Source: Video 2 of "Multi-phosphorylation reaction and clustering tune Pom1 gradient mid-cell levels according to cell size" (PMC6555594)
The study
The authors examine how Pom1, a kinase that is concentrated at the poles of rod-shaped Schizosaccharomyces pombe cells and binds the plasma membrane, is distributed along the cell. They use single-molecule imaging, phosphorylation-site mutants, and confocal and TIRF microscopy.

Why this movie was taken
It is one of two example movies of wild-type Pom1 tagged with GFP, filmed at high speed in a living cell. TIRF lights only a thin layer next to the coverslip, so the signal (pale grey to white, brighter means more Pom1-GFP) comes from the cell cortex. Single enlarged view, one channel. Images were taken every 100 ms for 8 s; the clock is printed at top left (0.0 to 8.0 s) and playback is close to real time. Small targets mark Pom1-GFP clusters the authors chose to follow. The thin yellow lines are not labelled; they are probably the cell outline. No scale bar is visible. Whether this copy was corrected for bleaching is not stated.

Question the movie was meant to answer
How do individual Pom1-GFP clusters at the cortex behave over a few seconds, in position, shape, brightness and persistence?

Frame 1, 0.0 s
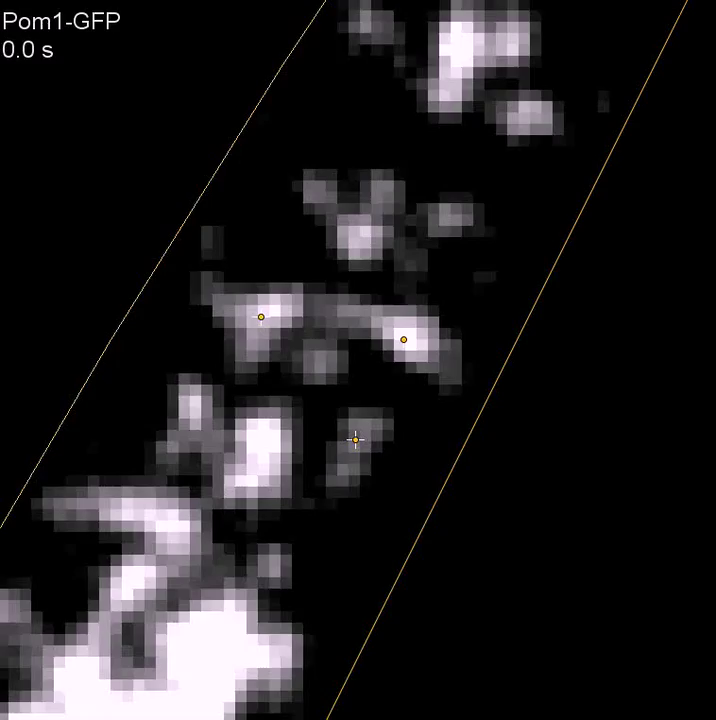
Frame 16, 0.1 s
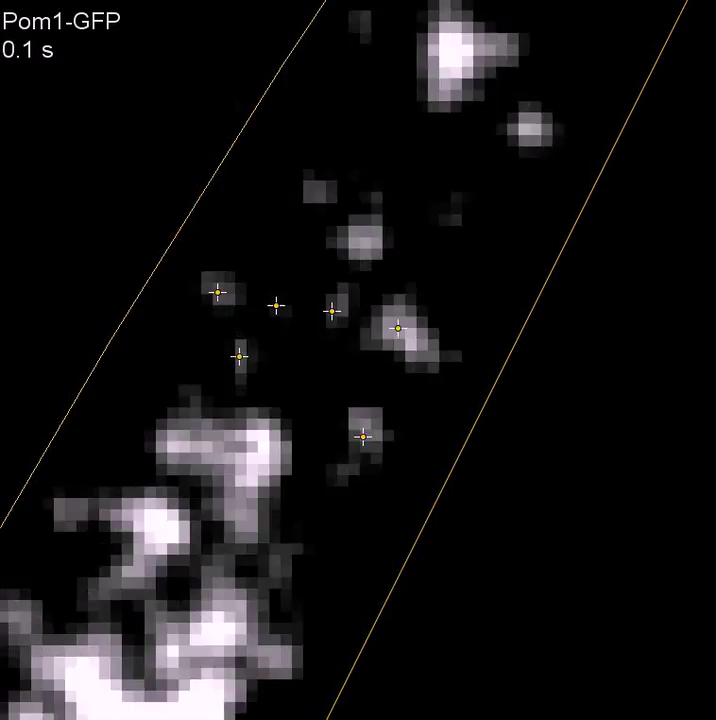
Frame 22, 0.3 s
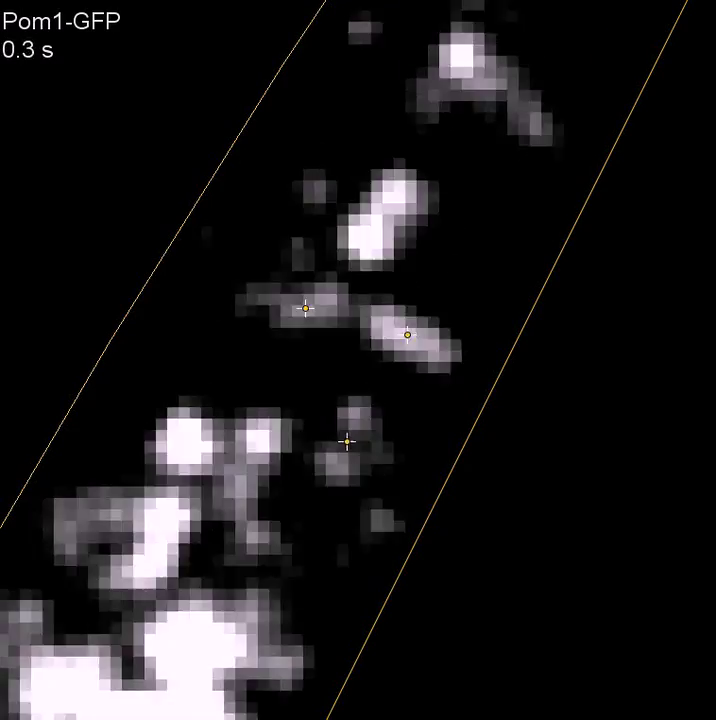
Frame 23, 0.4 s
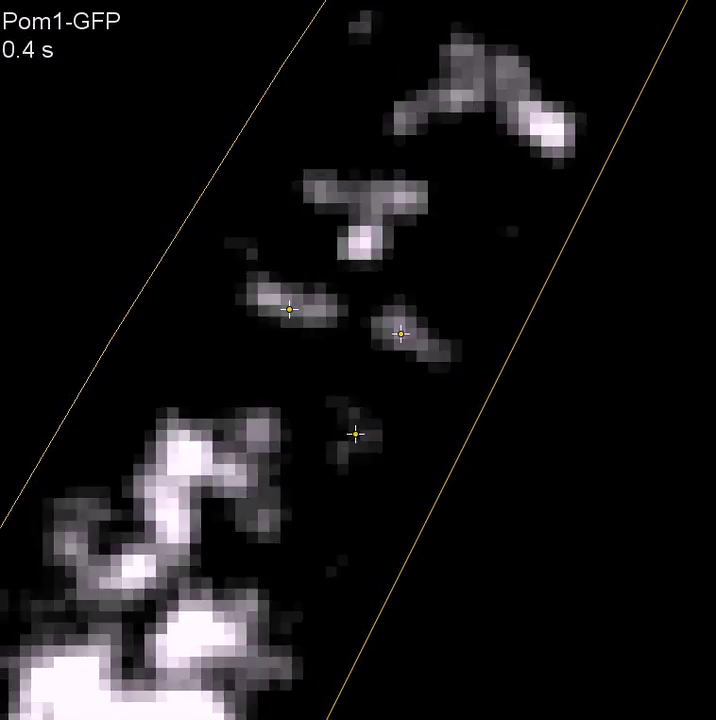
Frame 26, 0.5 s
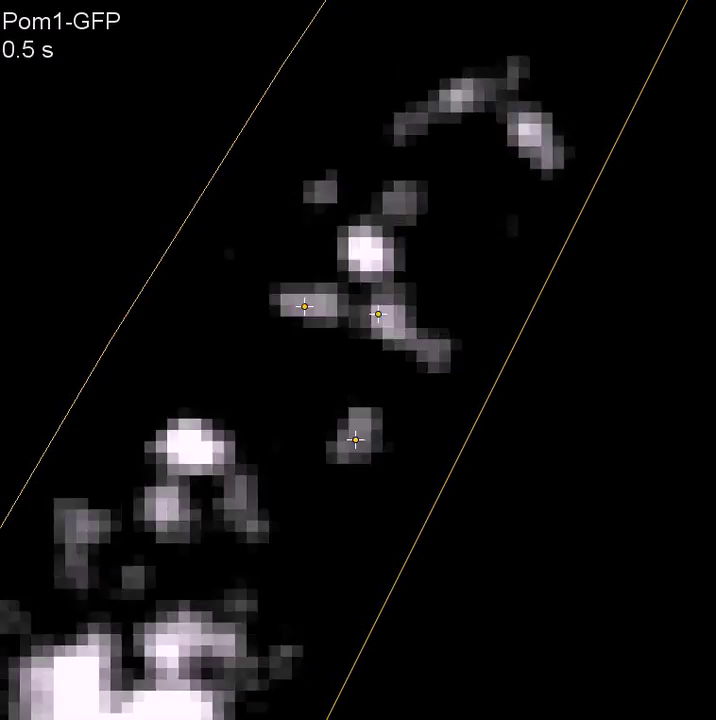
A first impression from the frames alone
Pom1 repeatedly refills a nearly empty cortical site. Seen: the site falls below or close to detection near 0.9, 1.6, 3.2 and 4.5-4.7 s, and Pom1 returns close by each time, sometimes to display saturation (2.2, 3.5, 4.1 s). Earlier counting found peaks recurring at vanished sites within 0.4 s two to three times as often as at nearby control positions. Known: other work reports Pom1 clusters confined in membrane microdomains in cells. Inference: what persists may be a lipid domain, a scaffold or a subthreshold Pom1 seed, so the lifetime of a site and the residence time of its molecules would be separate quantities. Static illumination structure or a local membrane bump could also give recurrence.

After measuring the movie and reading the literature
Flickering Pom1 patches return to same spot
In four movies of four yeast cells, patches of the kinase Pom1 that drop out of view come back at the same spot more often than chance, but raising the black cut-off on patches that are still visibly there gives the same pattern, so the video cannot show that a spot was ever empty.

Whether the cortical site ever emptied cannot be decided from this video, because 89% of its pixels are clipped to black. No raw frames, inert marker or bleaching test is available.

The flicker itself is there. The site goes black for one frame at 0.9, 1.6 and 3.2 s and lights again in the next frame, more weakly at 1.7 s. That is three of the reader's four events. The fourth, at 4.5 s, is a move: the old spot stays dim and the bright patch that follows lies 3-4 pixels away, where two clusters merge. The 1.6 s blackout and the 2.2 and 3.5 s peaks go with a change across the field; the 0.9 and 3.2 s blackouts and the 4.1 s peak do not.

In four movies, one cell each and two of them mutants, 213 of 471 vanished peaks return within 0.4 s (37-50% per movie), against 7-13% at displaced points and 15-25% at the same point at other times. The excess over the same place at other times is gone by about two seconds.

Does this mean a refilled site? I raised the black floor artificially, so that clusters seem to vanish while the original image shows them still lit. The same recurrence appears: 18/48, 31/80, 24/68 and 105/192, with 92-99.5% still lit. A surviving cluster cut off by the display is therefore enough. Dropouts also favour dim peaks, brightness matches across a gap, and shuffling frames within half a second gives at least as much return.

Some measurements go the other way. Pure noise is not enough: intensity has memory over a second, and peaks vanish less often than in shuffles. The 0.9 and 3.2 s blackouts follow a three-frame fall, which chance gives in 7% of shuffles and which the average gap in the four movies does not show. Real loss, movement or exchange probably contributes; which of these is untested.

The source paper already calls dimming and immediate brightening common, notes temporary disappearance and reappearance at the same location, and contrasts clusters lasting over 8 s with molecules staying 1-3 s. The nearest other paper that I opened reports submicron confinement and clusters binding as preformed units. What is left as new is the recurrence count and the warning that clipping alone reproduces it.

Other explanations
1. Partial exchange of molecules in a surviving cluster (source authors). Compatible with the best explanation. As sole cause of complete blackout and return, about 10%. For: molecule residence 1.1 and 3.1 s against clusters lasting over 8 s; gradual falls before 0.9 and 3.2 s. Against: reappearance takes one frame. Untested: no molecules were labelled separately.
2. Whole preformed clusters leave and another lands on the same spot (PMC6524964), about 10%. For: one-step binding reported there. Against independent landing: displaced points return at only 7-13%.
3. Lipid domain or scaffold outliving Pom1, about 5%. For: submicron confinement in cells, none on synthetic bilayers. Against: return chance falls from 0.28-0.33 after one dark frame to 0.02-0.05 after eight, though mixing of dim and bright peaks also gives a fall.
4. Fixed illumination or membrane bump, about 5%. Against: excess over the same site at other times is gone by about 2 s; cytosolic GFP shows no cortical spots (still images). A transient bump is untested.
5. Splitting, movement and re-merging (the legend's account of 3.2, 3.4 and 4.5 s): fits 4.5 s, probably contributes at 3.2 s, does not fit the black neighbourhood at 0.9 s.

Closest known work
PMC6555594 (source; opened): same movies, same dimming and return, same contrast of cluster lifetime with molecule residence. Left over: a count of returns against displaced and other-time controls, and the raised-floor control. PMC6524964 (opened, passages read): nearest other paper; TIRF of Pom1-mNG clusters that bind for under 2 s, land about 2 per square micron per second and are confined in submicron corrals in cells but not on synthetic bilayers; they bind and release as preformed units. Return to a vacated site is not tested in the passages read. PMC4547846 and PMC7060040: abstracts in search results only, not opened.

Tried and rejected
Field-wide flicker as whole cause: fits 1.6, 2.2, 3.5 s, not 0.9, 3.2, 4.1 s; dropout follows field level in 2 of 4 movies, by a partly circular test. Fixed illumination: disfavoured. Special refill order within 0.5 s: not found in 4 of 4 movies. Pure uncorrelated noise: rejected by intensity memory. The site's autocorrelation at 0.1 s is 0.44 over the first 36 frames and 0.28 over 44, so it depends on the window; I no longer use it against exchange. Average one-frame gaps show no ramp before the loss in any movie (n = 25, 32, 26, 44), so the falls before 0.9 and 3.2 s are not a general pattern. Repeated video frames were removed first.

